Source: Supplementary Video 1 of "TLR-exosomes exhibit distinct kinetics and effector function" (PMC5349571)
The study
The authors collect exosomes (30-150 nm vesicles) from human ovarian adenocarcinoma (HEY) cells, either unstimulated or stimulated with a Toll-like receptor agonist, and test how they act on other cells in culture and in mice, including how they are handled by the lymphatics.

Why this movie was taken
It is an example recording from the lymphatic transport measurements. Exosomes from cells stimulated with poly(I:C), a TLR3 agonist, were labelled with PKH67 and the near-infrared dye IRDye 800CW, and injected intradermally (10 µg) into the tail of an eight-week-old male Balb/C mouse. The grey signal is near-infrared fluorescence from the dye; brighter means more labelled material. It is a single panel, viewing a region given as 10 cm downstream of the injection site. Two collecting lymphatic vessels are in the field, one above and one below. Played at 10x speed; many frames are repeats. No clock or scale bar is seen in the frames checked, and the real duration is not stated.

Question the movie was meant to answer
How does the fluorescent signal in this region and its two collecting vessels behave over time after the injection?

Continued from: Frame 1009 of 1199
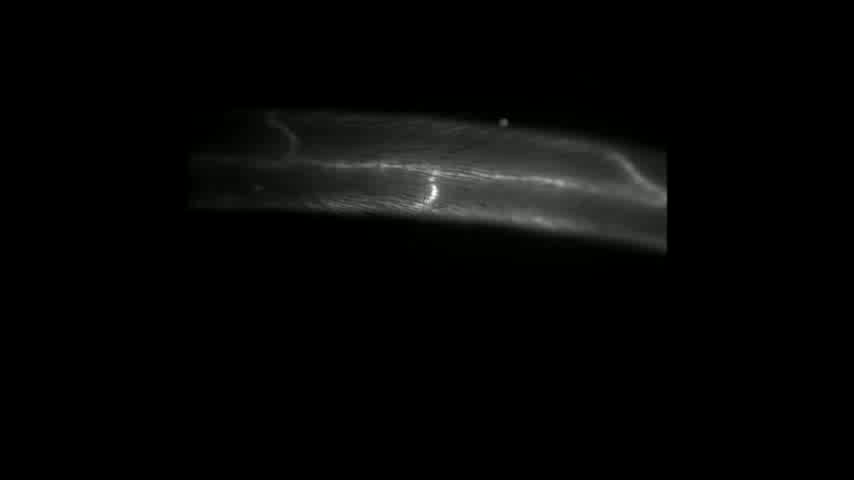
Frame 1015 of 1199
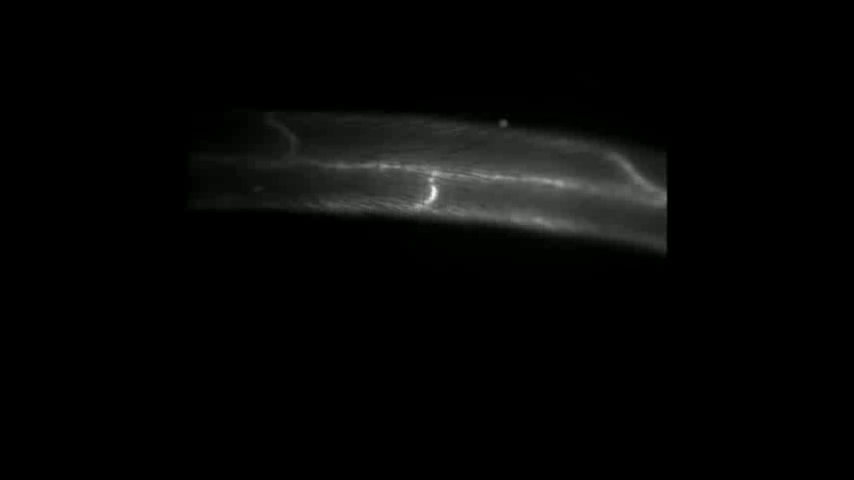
The tail lymphatics show no change beyond about half a percent over these six frames, too short a time to reveal net filling. Both collectors and the second branch keep their signal, and the upper collector's bright patches neither advance nor fade, so there is still no sign of a pumped packet.

The curved connection's foot now runs more smoothly toward the lower collector, as its beads merge partway through the interval. The lower collector gains no more than the rest beside it, and the streaks over both collectors soften at about the same time, so this is better read as an image refresh, perhaps with a very slight tail shift, than as lymph crossing between vessels. A foot that looks continuous does suit a true connecting branch, whose upper bead and gap persist.

The fine bands soften and return stepwise across separate structures, which makes compression a likely contributor alongside skin texture. The foot's beading is therefore unlikely to represent valve-bounded lymph.

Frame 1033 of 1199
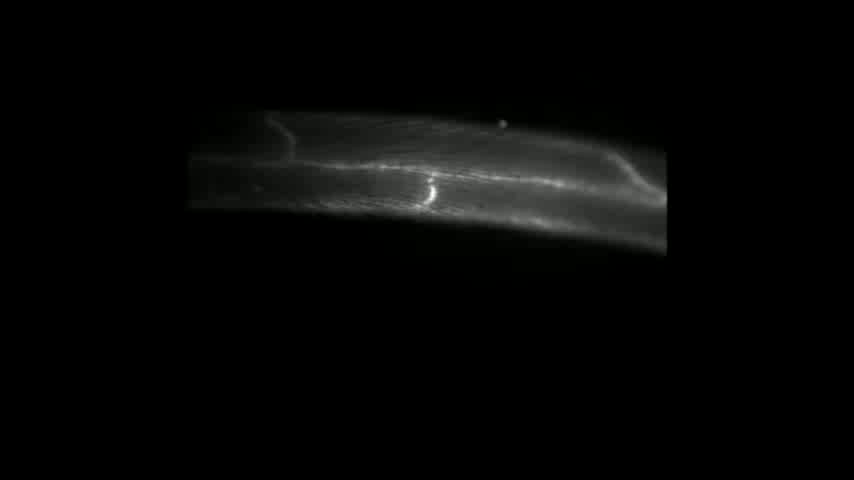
The tail lymphatics still edge upward: the upper collector and curved connection gain about 1%, the second branch slightly more, and the lower collector almost nothing over this short interval. No bright patch advances and no segment empties and refills.

The fine bands over the upper collector and the connection's foot return abruptly, hold, then soften again at the end. This reversal further weakens any reading of the foot's smoothness as lymph crossing between vessels, while the connection's bead and gap persist.

The abrupt sharpening and the final softening each coincide with a small jolt in which the vessels, tail outline and isolated spots shift together, as in the earlier rhythmic displacements. At the last one the lower collector's streaks away from the source edge lose contrast, but the average signal in that stretch does not fall. The vessel has therefore not lost label there; its overlying texture is blurred as the image updates with the movement. Pumping remains unresolved.

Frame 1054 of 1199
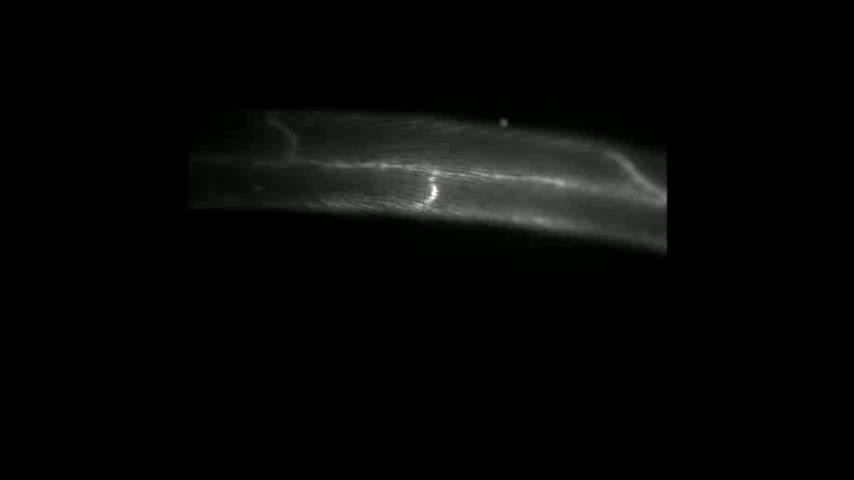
The tail lymphatics keep filling slowly, with the upper collector up about 2-3%, the curved connection about 2%, and the lower collector about 1%. The lower collector now lags the upper, which might reflect slower delivery or quicker clearance, but the difference is small over so few frames. Its streaks away from the source edge become sharper partway through without a bright front moving in from either side, so they are texture returning as the image updates, not a vessel refilling.

At the start, the upper collector, the curved connection and the spot at the tail's margin move slightly together as the tail returns to its usual position from the last jolt. No single vessel segment shortens. The lower collector's patch nearer the source edge holds its signal, so there is no sign of lymph being passed on.

The curved connection keeps its bead and gap, while its returning cross-bands again look like texture or compression. The upper collector's bright patches do not advance along it, leaving pumping unresolved.

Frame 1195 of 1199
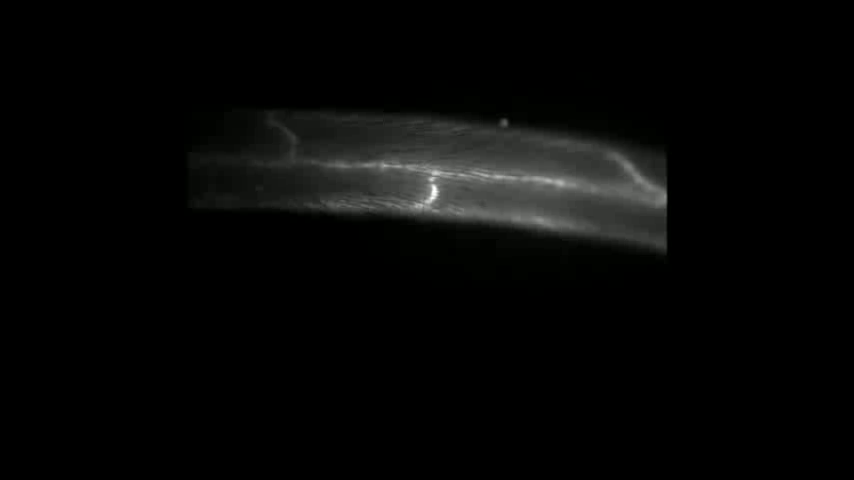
The tail lymphatics end the movie still filling, with no levelling off and no washout. Over this longer interval the upper collector gains about 10%, the lower and the curved connection about 7%, and the second branch about 13%. The isolated spots gain much less or fade into the haze, so camera gain does not explain it. Brightening has slowed to roughly a third to a half of its mid-movie rate, as expected when delivery from the injected dermis approaches the rate at which lymph carries label away, but it has not reached that balance.

The second branch softens, then ends as a clear line down to the upper collector, which again supports a true junction, though image refresh could produce the same change. The curved connection's body looks fuller while its bead and gap stay fixed; a small part of its core reaches the top of the display range, so its gain is slightly underestimated.

The whole tail keeps jolting and returning, as before. Intensity along each collector rises smoothly, with no travelling packet or emptying segment resolved, which leaves pumping unproven rather than absent, and the dye cannot show whether the exosomes remain intact.

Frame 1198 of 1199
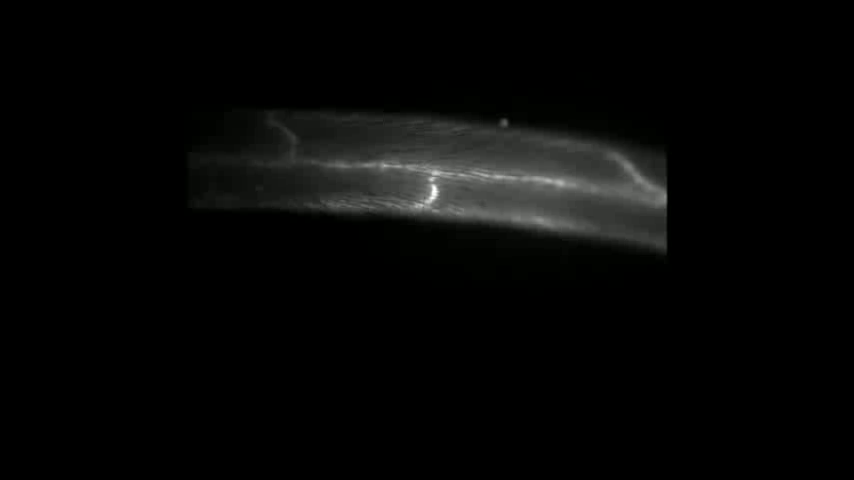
The tail lymphatics do not visibly change over these last three frames: both collectors, the second branch and the curved connection keep the same label, with the connection's bead and gap still in place. Some of these frames may be repeats, so this stillness says nothing new about lymphatic pumping or flow.

The recording therefore stops while the vessels are still slowly gaining label, before any plateau or washout. It shows arrival and a slowing rise, but not the level these vessels would settle at, how long the injected dermis goes on supplying label, or how quickly they would clear it once that supply ran down.

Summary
Collecting lymphatics in the mouse tail carry fluid and particles from the dermis toward draining nodes; in other work, contracting muscle segments and one-way valves drive this flow. Around frame 41 both collectors are dark. First traces appear by frame 61, label is rising in both by frame 118, and by frame 196 they form nearly continuous lines, suggesting parallel drainage of the injected dermis. The lower vessel dips by up to a quarter around frames 205-240, then passes its earlier level by about frame 260. The upper vessel's far end and a second side branch become visible later (frames 385-808). That would suit transport away from the edge that brightened early, but the lower vessel's stretch nearest that edge also appears late, so depth and detectability may set the order. A curved structure, probably a connection between the collectors, becomes the brightest feature. Every vessel is still gaining label at the end: from frame 844 to 1198 the upper collector rises by about a third, the lower by about a quarter and the second branch by about half, at roughly a third to a half of the mid-movie rate in the main vessels. The injected dermis is therefore probably still supplying label faster than this region passes it on. No clock is shown, so these frames give order, not minutes.

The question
The movie answers it partly. Signal rises gradually and almost continuously in both collectors, slows in the last third, and does not reach a plateau or washout. In the group's earlier study of HEY exosomes, tail vessels reached a steady level by about 20 minutes (PMC4834495), so this clip probably ends before that. The upper vessel is brighter and more continuous for most of the movie, while the lower is fainter and patchier. The isolated spots, present before label arrives, rise far less than the vessels, which argues against a gain change. No travelling packet or emptying segment was resolved: once the vessels are bright, fluctuations about the rising trend are about 1%, so slow packets of several percent should have stood out, but fast ones or those smoothed by compression could be missed. The whole tail jolts repeatedly, often at multiples of about ten frames, probably with breathing; these are not contractions. Pumping and transport speed remain undetermined. There is no unlabelled or unstimulated comparison, and IRDye alone cannot show that the exosomes are intact.

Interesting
The curved structure is dark at first, is among the earliest features to show label (by frame 61), and ends brightest. Arrival with the label makes autofluorescence unlikely; it may be a superficial connecting lymphatic sharing lymph between collectors, though scatter at a skin fold is possible. Moderately sure it is a vessel. Test: stain tail whole-mounts for LYVE-1 and podoplanin, and track a short bolus through it.

The movie's legend calls the lower vessel dominant, yet the upper is brighter near the source edge and keeps rising longer. In rodent tails the dominant vessel is defined as the first to show label and is usually brighter (PMC3744037). Here first appearance differs by only a few frames. The lower vessel lies near the tail's margin and may be seen obliquely, or the clip may be oriented differently from the legend. Moderate confidence in the brightness difference, low in its cause. Test: rotate the tail and compare both vessels face-on in raw images.

The lower collector dips around frames 205-240 and steps up around 445-475, each along its visible length almost at once. The upper collector does not dip and rises less in the step. This could reflect vessel-specific delivery or contractility, or tail roll. Low confidence. Test: restrain the tail and record raw, timed intensity from both vessels, with and without a nitric oxide donor to relax lymphatic muscle.

